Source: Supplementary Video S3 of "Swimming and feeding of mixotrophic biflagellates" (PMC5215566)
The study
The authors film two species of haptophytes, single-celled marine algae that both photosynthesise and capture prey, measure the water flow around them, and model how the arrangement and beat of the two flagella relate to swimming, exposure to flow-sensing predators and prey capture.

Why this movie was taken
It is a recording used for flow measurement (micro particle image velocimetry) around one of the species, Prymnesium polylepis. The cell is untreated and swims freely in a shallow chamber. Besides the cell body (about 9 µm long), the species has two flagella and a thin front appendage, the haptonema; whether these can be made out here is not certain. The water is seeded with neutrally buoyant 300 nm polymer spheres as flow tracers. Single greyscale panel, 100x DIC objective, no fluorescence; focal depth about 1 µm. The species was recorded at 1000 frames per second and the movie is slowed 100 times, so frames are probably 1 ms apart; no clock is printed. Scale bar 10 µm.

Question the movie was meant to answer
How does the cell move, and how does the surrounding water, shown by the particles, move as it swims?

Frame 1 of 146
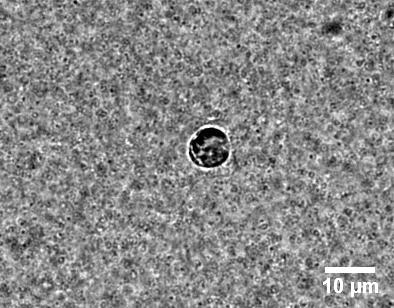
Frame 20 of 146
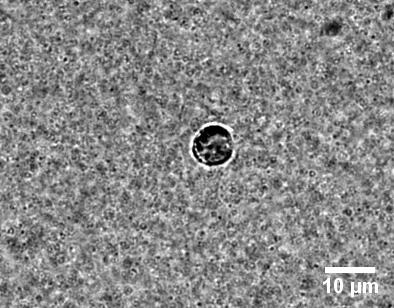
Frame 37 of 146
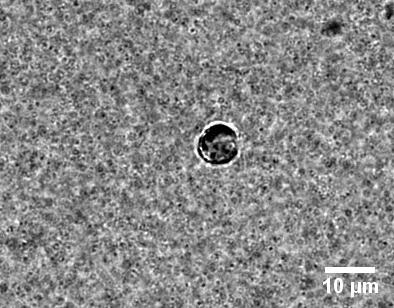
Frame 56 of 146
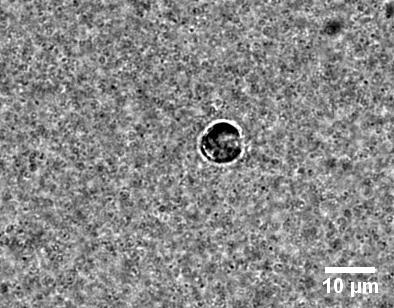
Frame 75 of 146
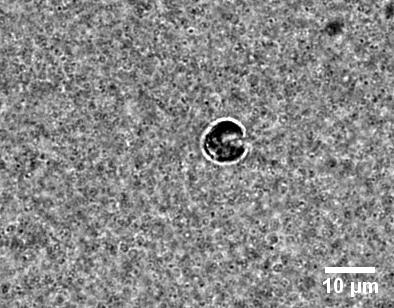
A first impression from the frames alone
Speed surges once every 28-29 ms although this flagellar type is described as undulating continuously. Seen (from my notes' tracking): body speed swings between about 20-30 and 55-65 µm/s, with minima near 14, 43, 72, 101 and 130 ms at an assumed 1 ms per frame. Known: at this scale speed follows thrust almost instantly. Inference: thrust is strongly pulsed. Smooth sinusoidal waves on two flagella in antiphase should largely cancel such pulses, so either the flagella beat nearly in step or the wave is asymmetric. Pulsed swimming also makes the hydrodynamic signal to predators periodic, which a time-averaged model would miss.

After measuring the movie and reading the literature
A "steady" alga surges with every flagellar beat
In the one free cell filmed, a marine alga reported to swim at constant speed sped up two- to fourfold and slowed again in all five beats recorded, and the water ahead of it nearly stopped and restarted in time with it.

What cannot be shown comes first. There is one free cell of this species and five beats; neither flagellum could be traced, so wave shape and thrust are inferred, and the effect on predators is untested.

Prymnesium polylepis swims with two long flagella carrying travelling waves. The source paper says that, unlike P. parvum, it swims at constant speed. In the paper's own movie the cell averages about 45 µm/s but slows in five of five beats, every 28-29 ms, and speeds up again, by a factor of 2.2-4.1 with the rim tracker and 1.6-3.1 with the most independent outline fit. The period matches the paper's 30 ms beat.

This is not a tracking effect. Interior, rim and outline give the same curve; only a crude dark-mask centroid does not. A real cell image moved steadily over real background gives a tenth of the modulation. Tracers 8-13 µm ahead nearly stop at each of five minima and run forward at each of five maxima. Distant tracers share only 1-2 µm/s, so the stage is not shaking. The same kind of registration finds P. parvum's known swings in Video S4.

Why? Water beside each flagellum moves in and out at the body's frequency. In five of five beats the right side leads the left by 47-75 degrees, and the body surges close to the time water converges from both sides. Near the cell the mirror-symmetric flow is the larger part; farther back it generally is not. I infer that splayed flagella, nearly in mirror step, add oblique forces along the path. A drag sketch with symmetric waves allows this at a 60 degree offset and gives no pulse in antiphase. So the reader's 'nearly in step' is supported and antiphase is excluded for this cell, but an asymmetric wave is neither needed nor ruled out.

Some measurements speak against the simple picture. The right side alone explains 74 % of speed variance and the left adds only 7 points. The body also wobbles sideways as much as it surges, nearly in phase, and in a direction the picture does not predict. One-sided or oblique driving therefore remains a serious rival, about 25 %.

The paper partly contains the pulse. Figure 2a-d, from this movie, draws strong flow ahead in one phase and weak flow in others, but lacks the velocity insets given for P. parvum; Figures 4 and 6 use averages. The principle is known from theory on isolated Chlamydomonas flagella. New is one measured case in an undulating haptophyte. The authors report that the offset varies among cells and over time, so others may surge less; tracking body and both flagella in many free cells would decide.

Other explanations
1. One side dominates, or the body wobbles along an oblique line about 45 degrees to its path: about 25 % as the main account. For: R alone predicts nearly as well as both (0.74 vs 0.81); forward and lateral oscillations are equal and nearly in phase. Against: flow beside L is at least as strong, L still adds, and the offset is locked in 5 of 5 beats.
2. Asymmetric wave as the main cause: about 10 %. Not testable without traced flagella; the 70 Hz term is small.
3. Tracking artefact: under 2 %. Three trackers, a constant-speed synthetic and independent tracers speak against it.
4. Vibration or jitter: under 2 %. Distant tracers share 1-2 µm/s.
5. Out-of-plane tilt foreshortening a steady speed: about 2 %. It would need about 60 degree swings every 29 ms and would not stop the water ahead.

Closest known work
Nearest: PMC8323821 (opened, passages), isolated Chlamydomonas flagellar apparatus: theory states that mirror-symmetric flagella at equal frequency and phase swim straight with velocity oscillating at the beat frequency. Same principle; differs in organism, no cell body, no flow measured.
PMC5215566 (opened; source): same cell, calls its speed constant; shows the per-beat swing only for P. parvum.
PMC10972011 (opened, passages): Chlamydomonas cell-centre oscillation at 44-61 Hz, consistent with the beat; breaststroke swimmer.
PMC9068220 (opened, passages): zoospore with two sinusoidal flagella; speed after a 12-point moving average; no per-beat surge in what I read.
PMC7017343, PMC12350500 (opened, keywords only): nothing on haptophyte speed.
PMC7616080, PMC3973360: search results only.
Left as new: the measurement in one undulatory haptophyte cell, with the matching pulse in the water, against a published statement of constant speed. Only openly licensed papers were searched.

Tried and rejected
Dark-mask centroid: jumps when the bright notch opens the mask. Single far windows: noisy; replaced by 73 pooled points. S1 as a repeat: stuck cell. Hilbert phase at record ends (123-129 degrees): edge effect; per-beat fits give 60 and 74 there. Antiphase beating: excluded by side flows. My first wording 'about threefold' was loose; per-beat ratios are 1.6-4.1 across trackers. My first claim that both sides jointly drive the surge was too strong: L adds only 7 points of variance.

